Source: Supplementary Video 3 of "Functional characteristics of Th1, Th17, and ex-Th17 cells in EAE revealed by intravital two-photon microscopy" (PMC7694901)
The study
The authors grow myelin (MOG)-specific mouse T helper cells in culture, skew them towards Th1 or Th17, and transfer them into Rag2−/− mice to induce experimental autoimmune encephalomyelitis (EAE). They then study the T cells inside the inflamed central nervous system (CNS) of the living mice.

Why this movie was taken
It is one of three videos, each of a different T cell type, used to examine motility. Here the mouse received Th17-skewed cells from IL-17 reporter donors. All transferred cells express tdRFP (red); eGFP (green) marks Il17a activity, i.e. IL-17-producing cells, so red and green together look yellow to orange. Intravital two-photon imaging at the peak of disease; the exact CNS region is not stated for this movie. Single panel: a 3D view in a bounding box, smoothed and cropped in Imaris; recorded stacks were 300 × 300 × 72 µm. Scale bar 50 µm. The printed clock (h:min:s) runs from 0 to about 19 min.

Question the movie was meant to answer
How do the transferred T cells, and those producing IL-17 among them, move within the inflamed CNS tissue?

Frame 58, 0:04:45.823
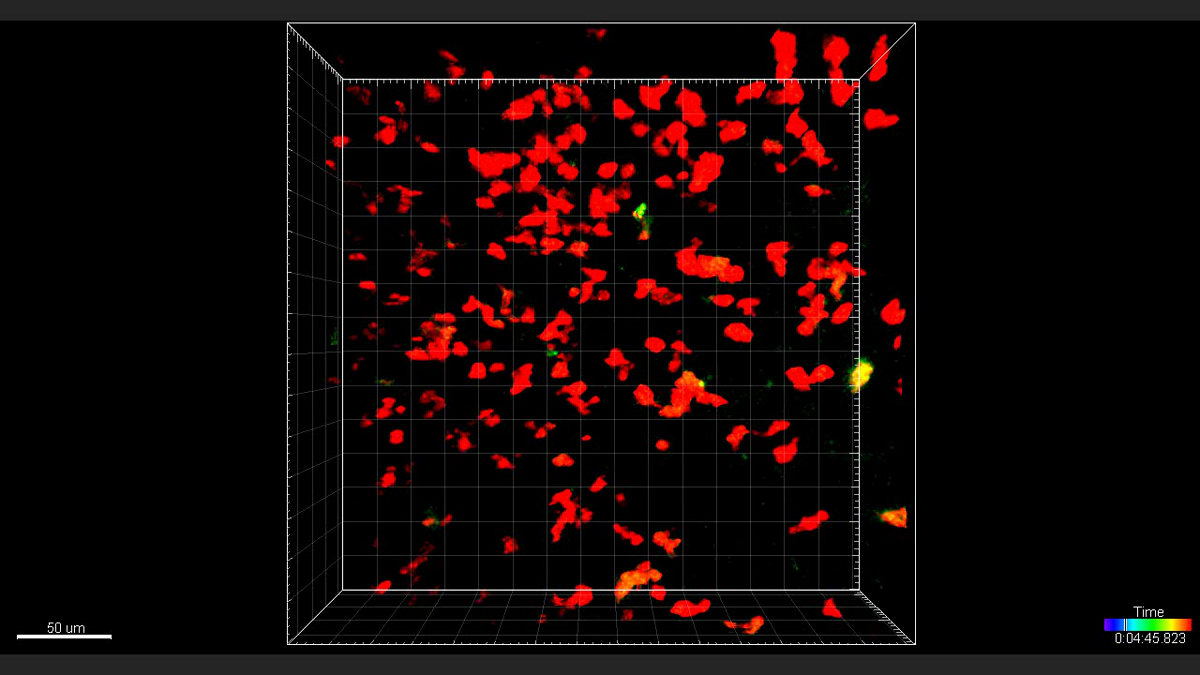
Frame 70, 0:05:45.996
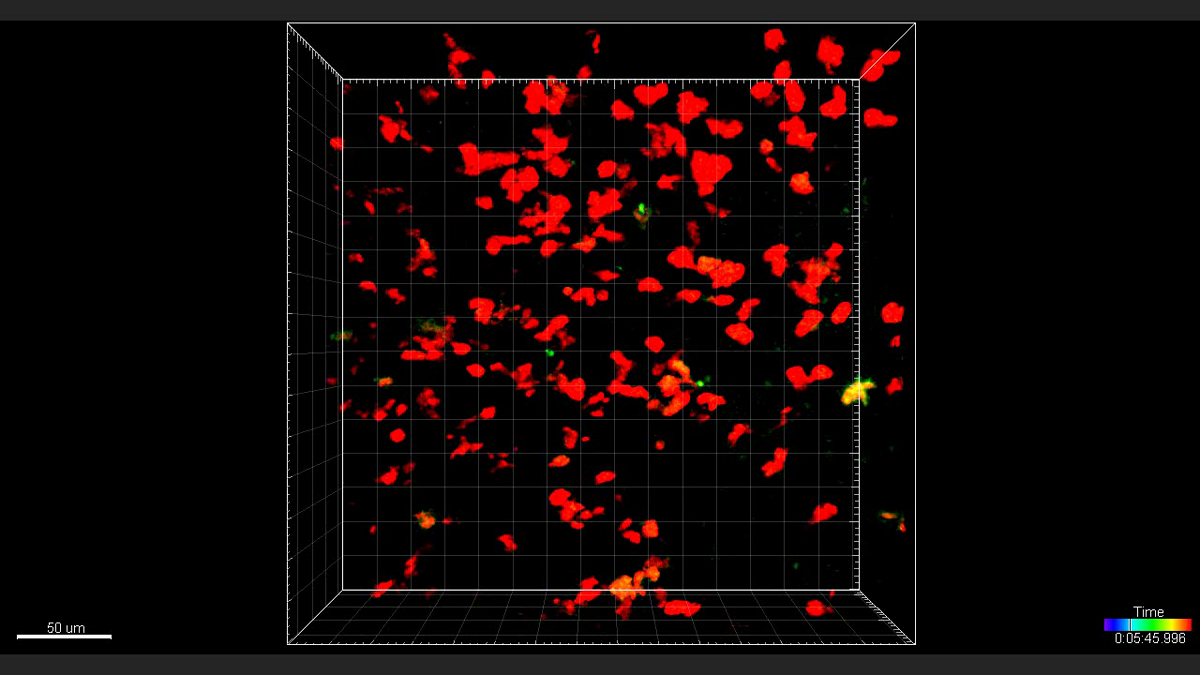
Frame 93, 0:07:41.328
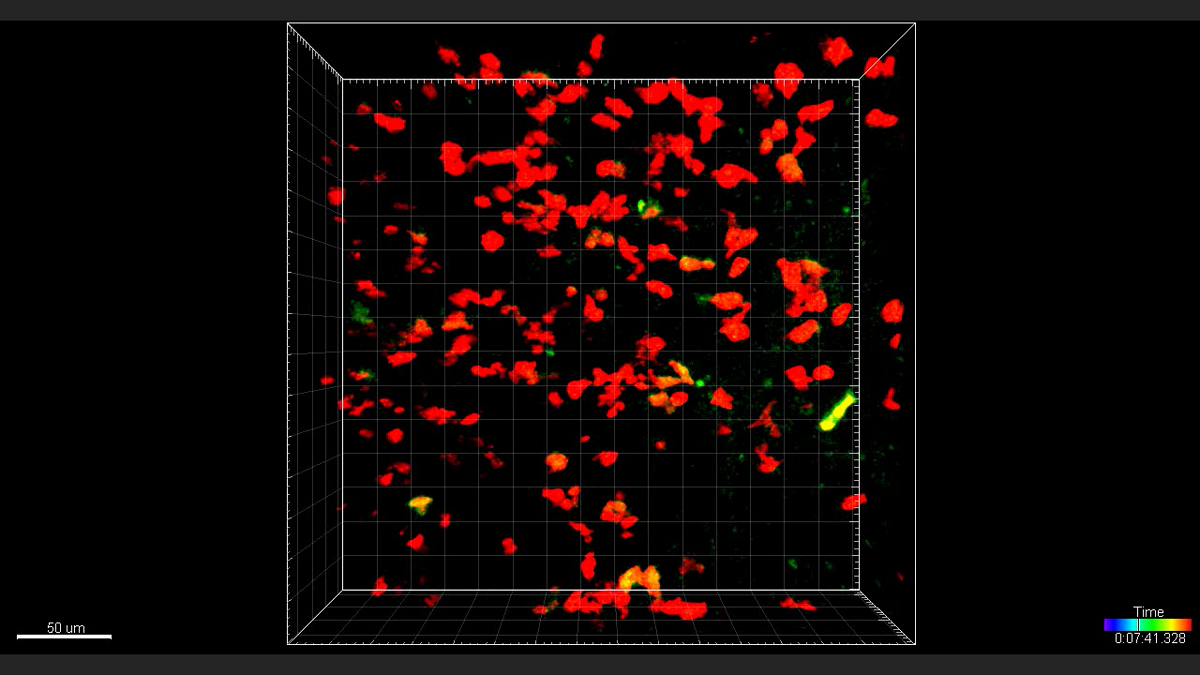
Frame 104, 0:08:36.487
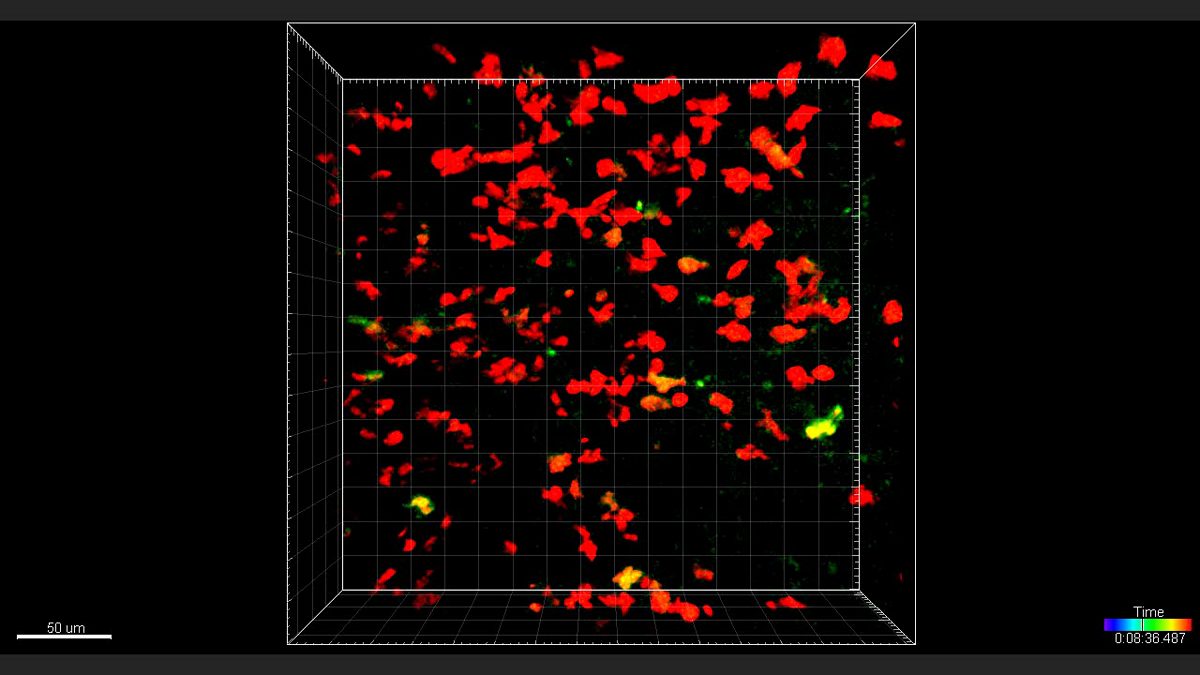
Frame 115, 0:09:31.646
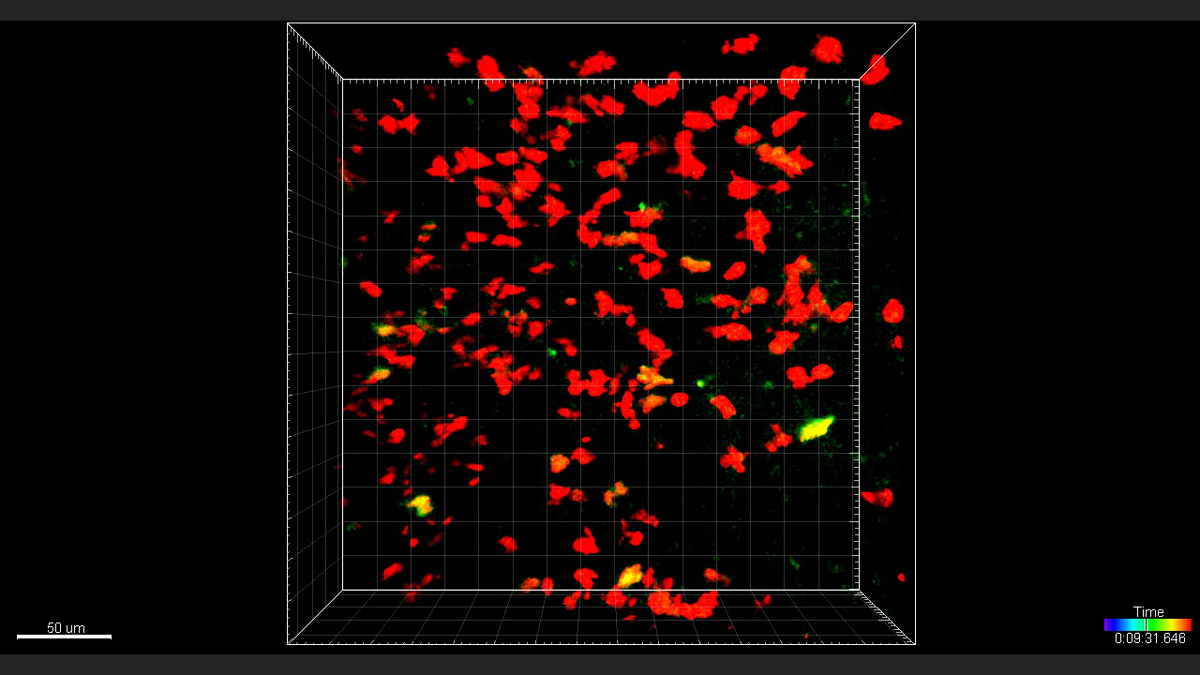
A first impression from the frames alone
A weakly eGFP-positive cell appears anchored at one spot for most of the movie while it reshapes and its tdRFP-only neighbours change. Seen: from about 7:41 to 19:03 a weakly eGFP-positive cell is found in every sampled volume within roughly one cell length of the same place, as a rod, a compact body and a rod again. A weakly eGFP-positive patch is also at or near this site from about 4:20, inside a larger joined mass, so identity before 7:41 is less secure. tdRFP-only cells join it and separate from it. The notes describe this object in pieces (rod shortening in place, paired rod, separating pair) and never as one long-lived anchored cell. Established: T cells recognising antigen can stop for minutes while their cortex stays active. Inference: this may be an IL-17 reporter-positive cell held by an unlabelled antigen-presenting cell, the opposite behaviour to the brightest producer. Successive similar cells passing through a favoured site would look alike.

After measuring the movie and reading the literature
One IL-17-reporter T cell stays put, reshaping
In the inflamed nervous tissue of a living mouse, one T cell carrying the IL-17 reporter signal stayed within about one cell length, as seen from above, for the last 11 minutes of the film while changing shape, which resembles the slow or tethered minority of T cells already described in this disease model.

Myelin-specific T cells in an EAE lesion patrol the tissue, and some pause. The finding says one weakly IL-17-reporter-positive cell is anchored for most of the movie, perhaps held by an antigen-presenting cell. The cause comes first: no phagocyte, MHC-II or activation signal was imaged, so it cannot be tested here.

What can be tested is the staying. The movie holds 21 volumes, about 57 s apart. In 13 of 13 volumes from 7:41, this one cell is at the same place. Drift-corrected, its net displacement is under 5 um and its largest excursion about 4.9 um, stable to the choice of landmark. It reshapes throughout. Its green ranks 5 to 15 of about 150 red objects, far above cells of equal displayed red.

Several measurements cut the claim down. Before 7:41 the green patch shifts 18 um, so it was not anchored from 4:20. Green visibility doubles at 7:41. Only 4-5 of its 12 steps are at or below 2 um/min, so it is confined rather than still. It merges with red neighbours at v15-v17, where identity rests on green, and red tracking alone did not return it. Depth motion up to about 21 um could hide in the projection. Neighbour contact is likewise only projected.

Is it unusual? Among green tracks of six or more volumes, 2 of 15, 3 of 14 or 2 of 11 are confined, by threshold; most move, the bright producer by about 60 um. So it belongs to a minority, but is not alone. Among all red objects, 10-16 per 12 steps are confined here against 0-2 in a mirror-image null; the ex-Th17 and Th1 movies give 41-64 against 2-12. Those movies have no green signal, so repeat in reporter-positive cells is untested.

The source paper shows this field as an IL17+ still and plots a slow tail of Th17 cells that this cell, at about 2.7 um/min, falls into. It does not describe the cell staying. The nearest paper opened reports about 20% of Th1 and Th17 cells stationary, anchored at a point, and constrained Th17 motion; this cell is slightly too fast for its stationary class. A review cites tethering reduced by MHC-II blockade.

Best reading, inferred at about 70%: one reporter-positive T cell in a confined, slow state. What remains new is one minute-by-minute example, in one mouse. It is a lead on whether slowing precedes reporter loss, not a finding.

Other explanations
(1) Similar green cells replacing one another: about 0.12 for v8-v20, about 0.4 for v0-v7. Against: rare chance occupancy (that null includes this site itself) and mask overlap. For: 57 s gaps, merging at v15-v17.
(2) Non-migratory autofluorescent or debris-laden phagocyte: about 0.12. For: fixed green dots and smear nearby, and a second confined red+green object. Against: T-cell size, saturated tdRFP, whole-body reshaping; the authors display it as IL17+. No spectral control.
(3) Bleed-through or gain artefact: below 0.05. Against: green far above 56-103 objects of equal displayed red in all 13 volumes. Clipped red leaves a small doubt; the v8 step affects all cells.
(4) Depth motion hidden by projection: about 0.15; up to about 21 um total by radial shift, using a perspective factor estimated from the box edges.
(5) Globally fixed tissue: rejected, most green tracks move.

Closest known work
NEAREST: PMC6813462 (opened at passages). SAME: two-photon at EAE peak; about 20% of Th1 and Th17 cells stationary, 'anchored around a fixed point, suggesting physical contacts with other resident cells', or looping locally; Th17 with constrained stop-and-go motion. DIFFERS: spinal subarachnoid space, active immunisation, no live IL-17 reporter in the passages read. Its stationary class is mean speed 2 um/min or less; this cell at 2.7 um/min would NOT qualify, though shape change inflates centroid speed, so it fits 'constrained' better.
PMC5116921, review (opened at passages): cites about 35% of myelin-specific T cells in spinal cord tissue tethered to a fixed point, reduced by anti-MHC-II; the original study was not found or opened.
PMC4268825 (opened at passages): stationary phases and APC contact of effector T cells in EAE meninges; no IL-17 reporter in the passages read.
PMC10151683 (opened at passages): intravascular Th17 arrest, a different compartment.
PMC7694901, source (opened): plots the slow Th17 tail.
LEFT AS NEW: only the minute-by-minute view of one reporter-positive cell confined and reshaping.

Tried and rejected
Rejected: bleed-through, drift, chance passage, globally fixed tissue, uniqueness, anchoring from 4:20.
Corrections to my first draft: I had quoted only the moving green cells; confined ones exist too. The equal-red ratio to the single control cell is 2.7-8.5, not three to nine. Depth allowance rises from about 10 to 21 um. Confined-object counts are restated with both cutoffs.
Weak points: red tracking did not return the target. A first run on the Th1 movie misfound volumes and crashed; a check replaces it. Mirror false links reach 12 in the Th1 movie. The ex-Th17 movie dims strongly late on. Confined red objects may include non-T debris. Searches found no anchored IL-17-reporter cell in EAE.

